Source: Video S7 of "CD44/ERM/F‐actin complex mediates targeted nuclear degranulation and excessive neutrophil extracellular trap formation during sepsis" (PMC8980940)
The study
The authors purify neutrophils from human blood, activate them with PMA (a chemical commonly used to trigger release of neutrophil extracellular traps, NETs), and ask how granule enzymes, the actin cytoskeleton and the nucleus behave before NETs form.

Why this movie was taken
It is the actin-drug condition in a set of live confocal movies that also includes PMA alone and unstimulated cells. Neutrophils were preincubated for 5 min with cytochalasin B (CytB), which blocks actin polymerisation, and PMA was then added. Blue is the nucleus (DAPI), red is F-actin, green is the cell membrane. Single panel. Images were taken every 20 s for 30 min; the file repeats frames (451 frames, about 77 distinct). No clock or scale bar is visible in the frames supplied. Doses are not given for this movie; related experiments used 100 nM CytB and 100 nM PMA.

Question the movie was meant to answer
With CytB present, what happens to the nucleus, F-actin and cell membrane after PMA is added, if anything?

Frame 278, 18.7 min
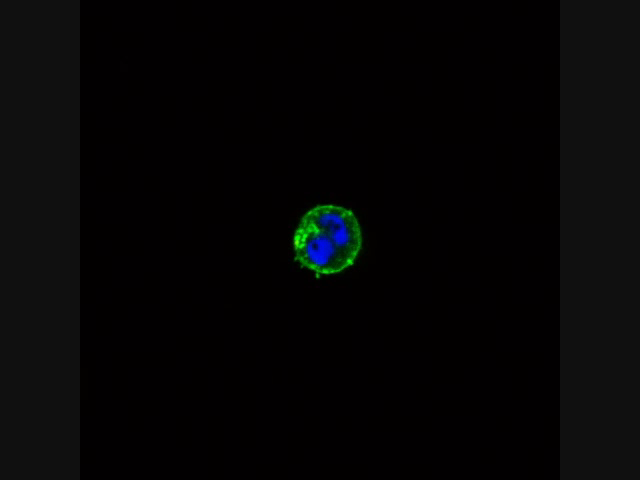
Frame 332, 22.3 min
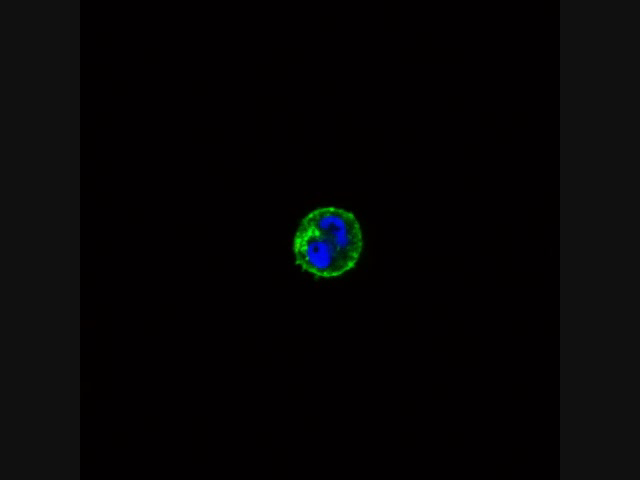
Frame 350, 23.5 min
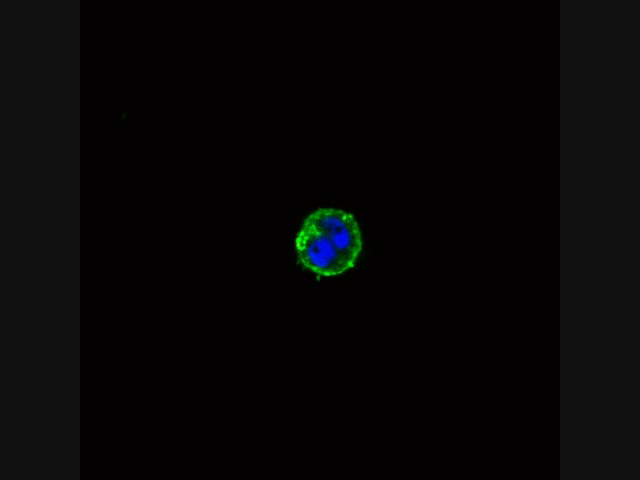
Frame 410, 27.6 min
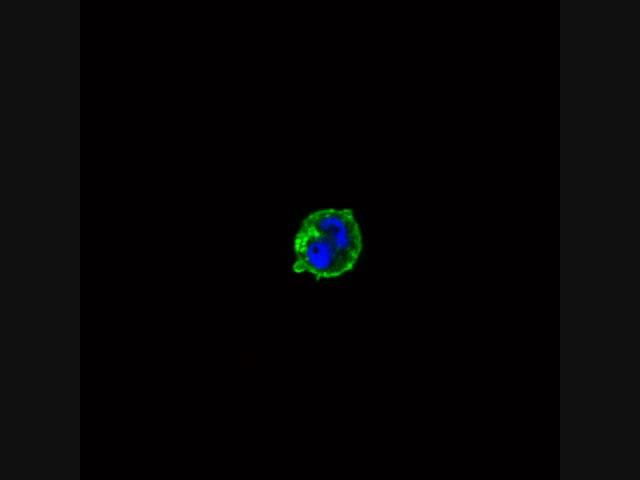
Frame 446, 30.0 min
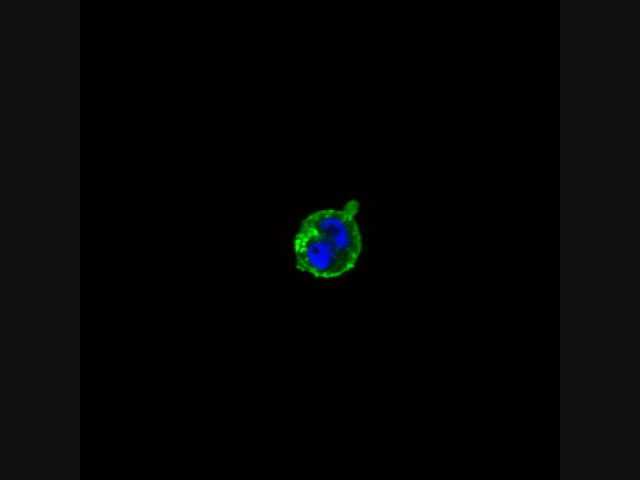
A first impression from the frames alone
Late-onset blebbing with one bleb collapsing as another grows. Seen: the neutrophil has a closed, nearly round membrane for about 26 min. A membrane loop then lifts off at about 26.4 min and is a rounded bleb by 27.6 min. From about 28.0 min it shrinks to wrinkled membrane while a second bulge lengthens into a round-headed bleb by 30.0 min. Established: blebs inflate by cytoplasmic pressure where the cortex or its membrane attachment is weak, and retraction usually needs actomyosin. Inference: the blebs may share one pressure pool, so opening the second relieved the first. Retraction of the first without detectable F-actin would then be partly passive. The delay could mark a threshold of cortical loss, a slow PMA effect, or early injury. Only one pair of blebs was seen and the movie ends during growth.

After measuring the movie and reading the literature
One late bleb shrinks while another grows
Near the end of one recording, the single white blood cell given an actin-blocking drug and an activator pushed out a small membrane bubble that soon shrank while a larger one grew on the opposite side; the change is real, but no link between the two bubbles, and no effect of the drug, could be shown.

The limits come first. There is one cytochalasin B plus PMA cell and one pair of blebs, in a single optical section. The experiments that could show coupling cannot be run here, and the one available test, area balance, went against simple exchange of fluid.

What is seen is solid. Late in the movie a loop lifts from the lower-left margin, becomes a small bleb, then shrinks to a ridge while an upper-right bleb lengthens. Outside the earlier outline the first goes from 26 to 94 and back to 33 pixels, the second from about 10 to 218. The swap holds at four thresholds and in images with matching nuclear pattern, so a general focus shift does not explain it. Local movement of the small bleb out of the section is untested. Small nubs stood at the first site long before.

The link is not shown. The second bleb is present when the first is largest, and its biggest step follows the first's collapse, which favours coupling. Against it, combined area rises from 158 to 251 pixels and most growth comes after the first bleb has finished shrinking. A published model puts the order the other way, with retraction starting the next bleb (PMC4632591). The first bleb's life is near a normal bleb cycle, though its growth was slower and its shrinkage faster than that paper gives.

Actin-free retraction is not established. Red signal is weak and falling, yet a rim persists beneath compression blocks. The authors' fixed cells given the same treatment show clear F-actin rims at 30 minutes (Fig 4B), so weak label in this movie is poor evidence for a missing cortex.

Nor is the event tied to the drug. In the PMA-only field, two of five visible cells bear large blebs, but these persist rather than collapse; the three movies of that field count once. The single unstimulated cell changes its bulges late, which keeps light or handling stress open. That comparison is imperfect: the change began near mid-movie, is slow, and includes drift and brightening. No viability dye was used.

The paper says morphology and membrane stayed intact and mentions no bleb in the passages read. Blebbing does not mean rupture, so this adds a detail to that statement without overturning it. Thin tubes on cytochalasin D plus PMA neutrophils are published (PMC5504967).

I conclude that this is a true but ordinary pair of overlapping blebs, cause untested. Volumetric imaging of many cells, including cytochalasin alone and a viability dye, would settle whether blebs compete.

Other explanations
(a) Shared pressure, UR relieving LL: about 12%. For: opposite signs; UR appears just before LL declines; the largest UR step (+55 px, 424->430) follows LL's fall, although 424 lies in a partly different plane. Against: the plane-matched sum is not constant (158, 155, 208, 251 px); LL is finished by 424 while UR goes on; LL volume is about 0.4% of the cell and final UR about 1.4% (crude 2D estimate). (b) LL retraction raising pressure and starting UR (PMC4632591 model): about 5%; against, UR is visible before LL shrinks. (c) Late light or handling injury: about 13%. For: the 1 unstimulated cell also changes late: top bulge 814->72 px, right edge 403->413. Against: that began near frame 200 and is slow; its upper distance partly recovers at the end (52.8->55.5); top and bottom edges both move downward, so drift contributes; its green rises 68.8->103.5, which inflated my first dark-area measure, so a relative threshold was used. No viability data. (d) LL moved locally out of section: about 5%.

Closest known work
Nearest opened: PMC4632591 (passages), a bleb-cycle model in which expansion lowers and retraction raises intracellular pressure and may start another bleb elsewhere. Same: successive blebs linked by common pressure. Differs: theory, intact cortex, retraction first. PMC5504967 (passages): human neutrophils with cytochalasin D plus PMA do not spread and form about 200 nm tubulovesicular extensions. Same: protrusions after an actin drug plus PMA. Differs: another drug at 10 ug/mL, fixed EM, tubes not blebs. Not opened, title and abstract only: PMC5709380, PMC3989058, blebs as pressure-driven at weakened cortex. PMC7132277 unavailable. Left as new: only a single live example of overlapping opposite blebs in one CytB+PMA neutrophil.

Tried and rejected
Global focus jump: rejected by plane-matched frames. Drift: 0.3 px or less over 388-448. Threshold choice: swap present at 4 of 4 thresholds. Duplicate frames: allowed for. Simple volume exchange: not supported. F-actin recruitment to LL: no rise (8.3-8.6 where measured on retraction) but uninformative because of compression. CytB being required for any bleb: not so, PMA-only blebs in 2 of 5 visible S2 cells, though those differ in persistence. My earlier phrase 'drug-weakened cortex' was dropped after Fig 4B.

